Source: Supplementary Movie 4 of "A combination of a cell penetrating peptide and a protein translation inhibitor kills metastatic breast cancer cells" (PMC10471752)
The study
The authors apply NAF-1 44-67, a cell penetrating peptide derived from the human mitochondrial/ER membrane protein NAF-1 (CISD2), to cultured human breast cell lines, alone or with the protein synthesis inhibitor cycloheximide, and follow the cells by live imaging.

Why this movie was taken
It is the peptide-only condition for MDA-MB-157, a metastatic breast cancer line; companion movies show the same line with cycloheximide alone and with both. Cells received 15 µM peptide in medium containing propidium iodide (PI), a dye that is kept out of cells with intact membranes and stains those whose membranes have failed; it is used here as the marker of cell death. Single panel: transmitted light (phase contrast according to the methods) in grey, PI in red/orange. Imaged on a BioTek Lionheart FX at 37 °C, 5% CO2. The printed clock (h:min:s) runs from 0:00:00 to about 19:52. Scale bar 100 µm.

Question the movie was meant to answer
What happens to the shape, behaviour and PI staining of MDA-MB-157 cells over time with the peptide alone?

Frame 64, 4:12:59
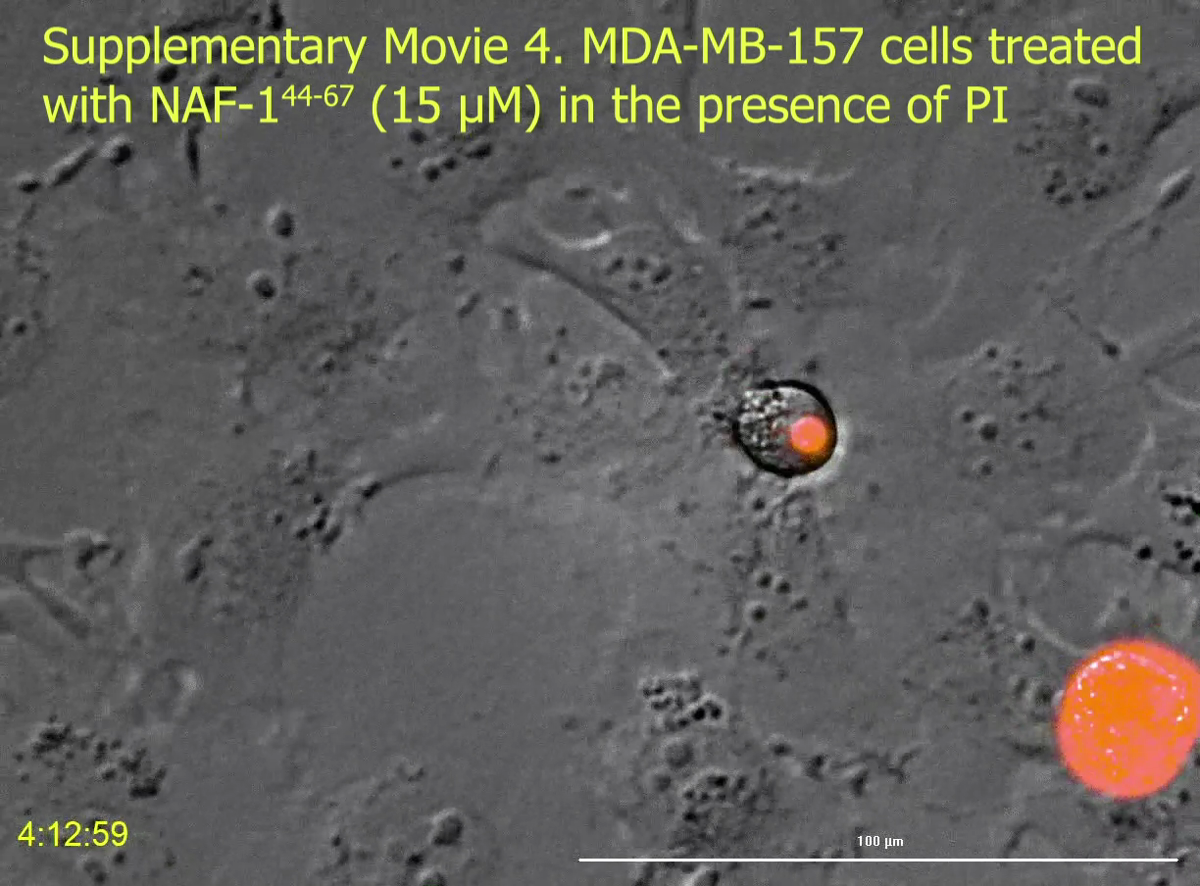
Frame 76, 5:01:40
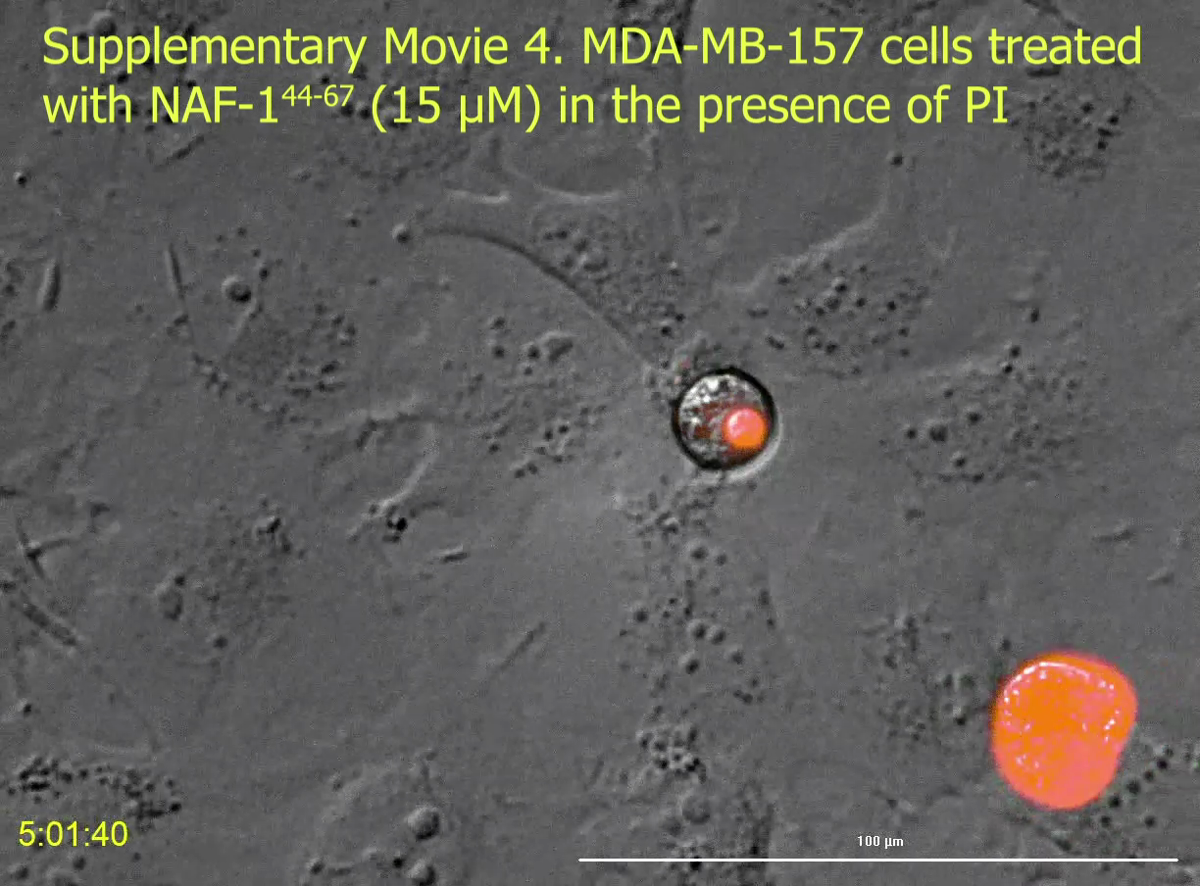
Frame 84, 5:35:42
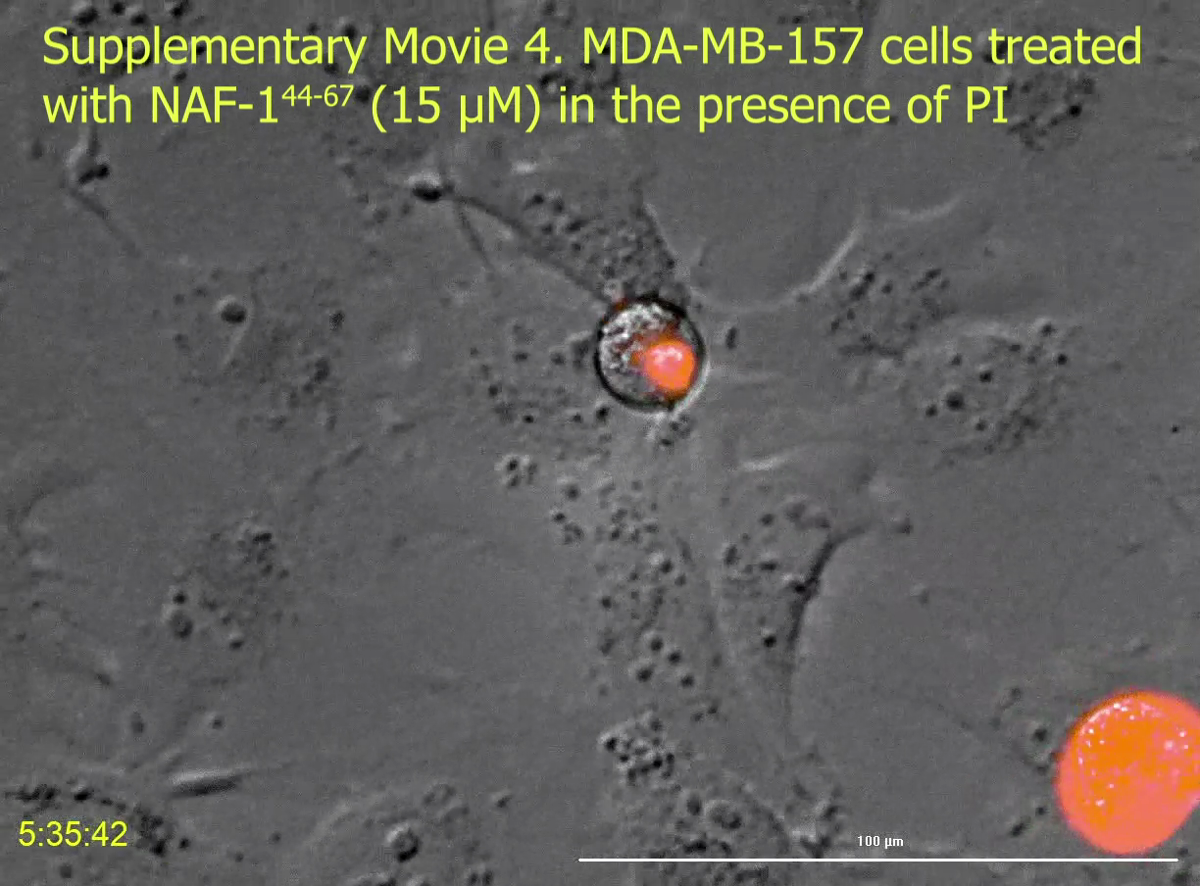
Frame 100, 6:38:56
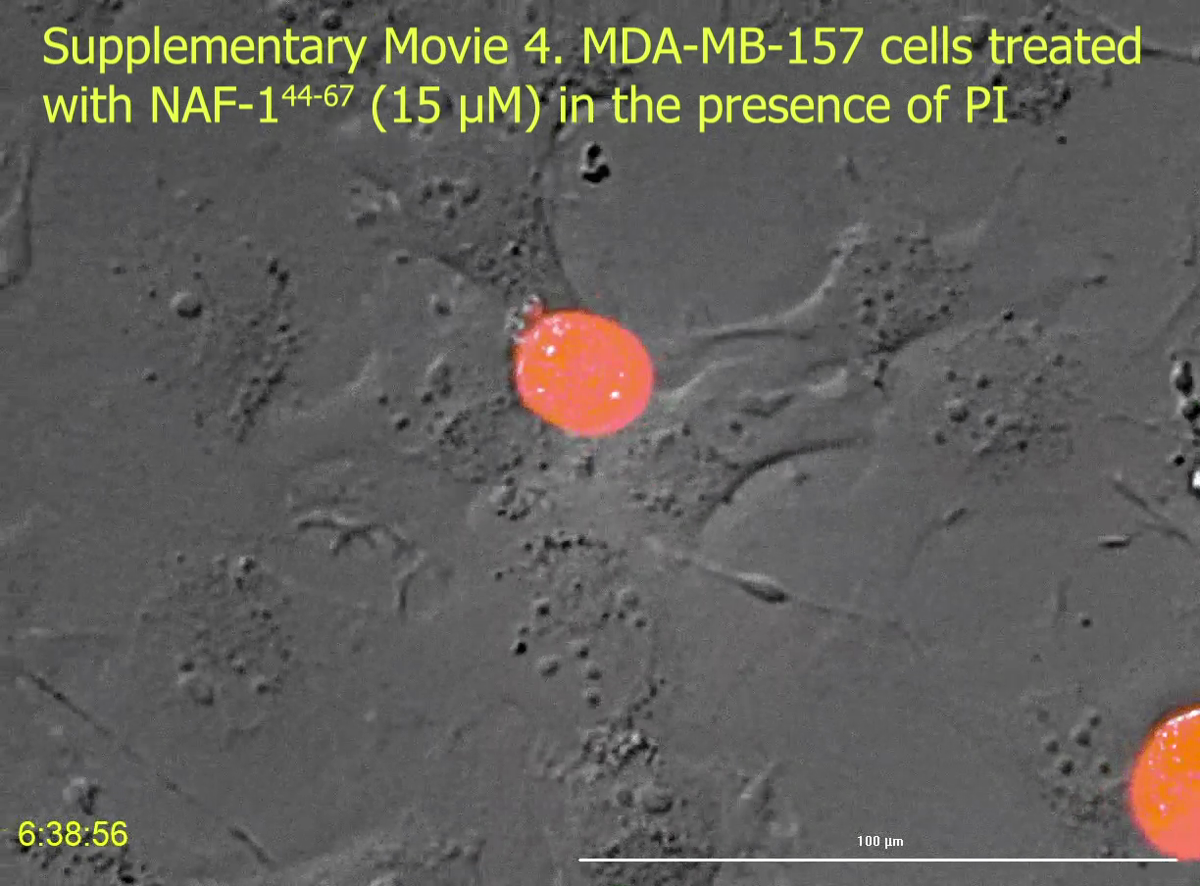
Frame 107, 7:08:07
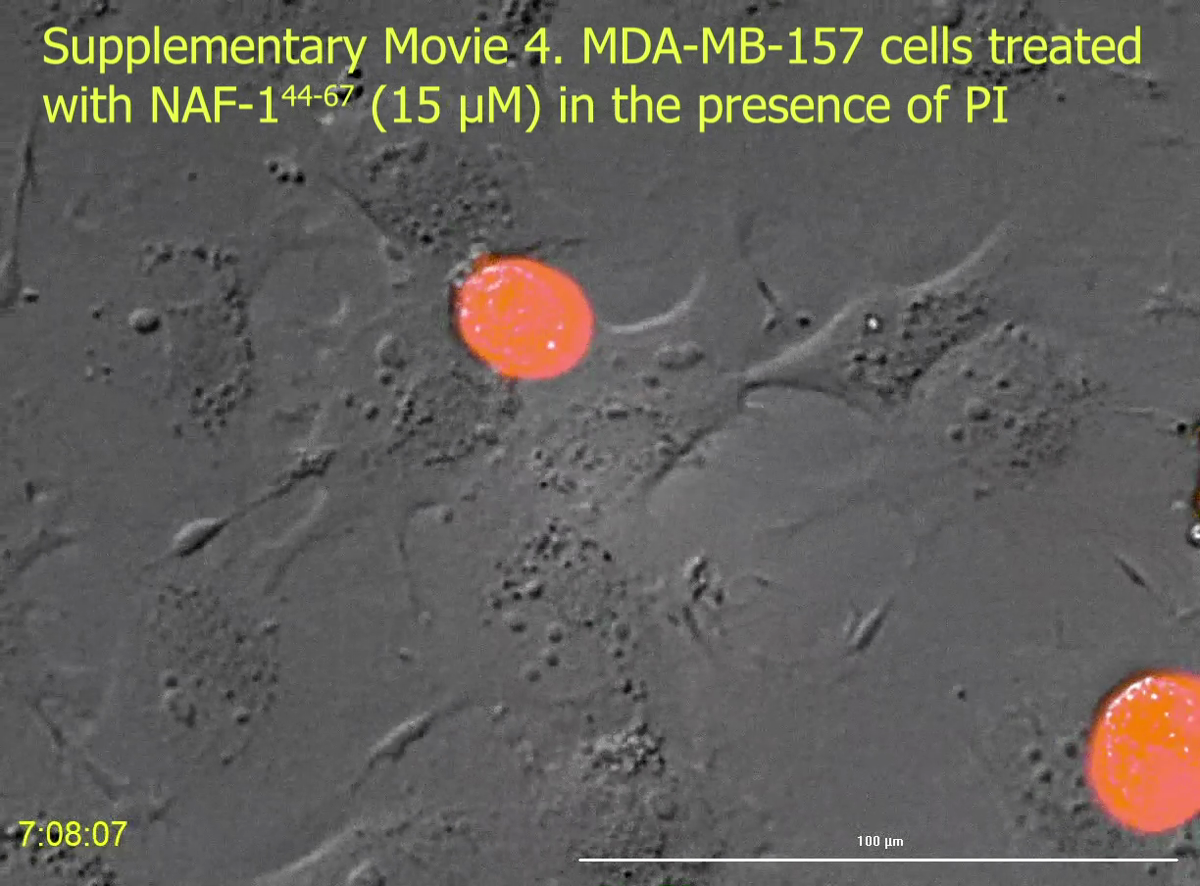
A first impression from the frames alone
Final membrane rupture follows within about ten minutes of a sudden tug by a neighbour. Seen: PI stays mainly in a compact spot for about three hours. Between 5:30:50 and 5:35:42 the body jumps about 17 µm as the upper central cell shortens. By 5:45:26 the whole body fluoresces, and it then widens from about 18 to 22 µm. Inference: traction on an already leaky membrane may have triggered its rupture, so neighbour mechanics could set when an apoptotic-like cell lyses. Against this, it is one event, and the same body was carried about 40 µm between 2:30 and 4:13 without rupturing.

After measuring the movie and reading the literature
Dying cell bursts as its neighbour yanks it
One shrunken, slowly leaking dying cancer cell was dragged about 18 µm in under five minutes by a neighbour that shortened, and dye began flooding into it in that same interval; this was seen in 1 of 2 cells that could be scored, and the other flooded without being pulled.

Does a living neighbour decide when a dying cell finally bursts? The data cannot say. The tests that matter, a count over many cells and the order of pull and dye entry, could not be made, and the one fair comparison speaks against a need for pulling. The sequence was seen in 1 of 2 scorable dying cells.

A shrunken MDA-MB-157 cell carries a compact PI-stained spot, probably its condensed nucleus, for about three hours, attached by a debris-lined contact to a living cell above it. PI is flat from frame 78 to 83. Between frames 83 and 84 (5:30:50 to 5:35:42) the body moves 17-18 µm while the background stays put. Thirty earlier steps never exceeded 6 µm. By eye, the neighbour shortens from about 53 to 36 µm with its tail tip nearly fixed. The movement reaches 35 µm by frame 87, then partly reverses. PI goes 287, 372, 730, 1534 in frames 83, 84, 85 and 87, and diameter grows from about 17.5 to 23 µm by frame 88.

So the observation holds, with one correction: PI acceleration begins in the same interval as the jump, not ten minutes later. A pull could tear a weak membrane; a failing cell could let a stretched neighbour recoil; or the two could coincide. An exact match by chance is about one in 31, before allowing for the event having been chosen afterwards. Against a causal pull, the first dying cell in this movie goes from no PI to a nuclear spot to full filling in about ten minutes, moving about 2 µm per step with no visible pull. A smaller PI rise at frame 77 also came without a jump.

The other movies do not help. Movie 6 cells die almost together, movie 5 cells are stained at the start, and movies 7 and 9 hold few deaths. A movie 10 test gave no enrichment, but its method missed the known jump, so it is discarded.

The source paper plots population PI and cell-line behaviour only. The nearest paper opened finds that NINJ1 alone does not complete rupture of pyroptotic cells without added mechanical stress (PMC11527205). What would be new is a neighbour as the source of that stress, here one event with cause untested. I put coincidence at 0.45, traction at 0.28 and reverse or common cause at 0.27. Imaging many dying cells every 10-20 s would settle the order.

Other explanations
1) Traction triggered or advanced rupture (0.28). For: the only large jump in the record coincides with PI acceleration after about 25 min of flat PI; an exact match with one of about 31 intervals by chance is about 3%, before allowing for post-hoc choice. Earlier drags were at most 36 px per step and 56 px over three steps, so the cell's survival of them is only weak counter-evidence: none was as strong. Against: n=1; order unresolved; cell 1 filled with no tug. 
2) Coincidence (0.45). For: cell 1 goes from PI-negative to a nuclear spot to full filling in about ten minutes with steps of about 10-14 px; cell 2 had been leaking since roughly 2:30; the event was picked after the fact. Against: tight timing. 
3) Reverse or common cause (0.27): the dying cell gives way as it lyses and the stretched neighbour recoils with it. For: the neighbour looks thin and stretched at f83 and recoils in one interval with tail tip nearly fixed. Against: swelling is not visible until after f84; no tether was seen breaking. 
4) Stage jump, drift or splice: rejected. 
5) Focus or display scaling: unlikely; PI rises about 5-fold over three unique frames and stays high. 
6) Attempted engulfment: contact and debris persist, but none was seen in the frames viewed; cannot be excluded.

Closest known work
Nearest, opened by passages: PMC11527205 (preprint). NINJ1 sets membrane fragility under stretch; in pyroptotic cells NINJ1 alone is not sufficient for full rupture and additional mechanical stress (imposed flow) is needed. Same: outside force completes rupture of an already permeabilised dying cell. Differs: applied flow or stretch, pyroptosis, no neighbour. What would be left as new: a neighbour cell as the source of the force, seen here once and not shown to be causal. 
PMC12697764 (opened, a check, little text matched): secondary necrosis after caspase activation without GSDME; no mechanical element in the passage seen. 
PMC5216131 (abstract only): caspase-3-cleaved DFNA5/GSDME drives secondary necrosis; a spontaneous route to the same end. 
PMC9754625 (abstract only): glycine blocks NINJ1 clustering and suppresses membrane rupture. 
PMC13631255 (abstract only): membrane repair delays secondary necrosis. 
No paper on a neighbour's contraction timing lysis appeared in 6 searches, which match titles and abstracts only.

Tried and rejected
Against the tug reading: cell 1 filled without a tug; a smaller PI rise at frame 77 came with no jump; pull and PI rise share one interval, so pull-first is not shown. 
Against coincidence: the jump is about three times any of 30 earlier steps. 
Stage jump or splice: rejected. 
Automated enrichment test in movie 10 (87 blocks, mean percentile 0.50): DISCARDED, because the same matching did not recover the known jump in the main movie. 
Movie 5 (CHX): 944 PI-blob steps, largest 66 px; capped at 140 px and similar areas, and the cells are already stained, so it does not test rupture. 
Bottom-left body and right-edge body are cut by the field edge or enter stained; not scorable. The late round body with faint PI (frames 272-294) never fills by the end and was not measured. 
Correction to my first draft: it cited earlier steps of up to 54 px; those mix in segmentation noise, and spot tracking gives at most 36 px. Body size before about frame 61 is unreliable and was not used.

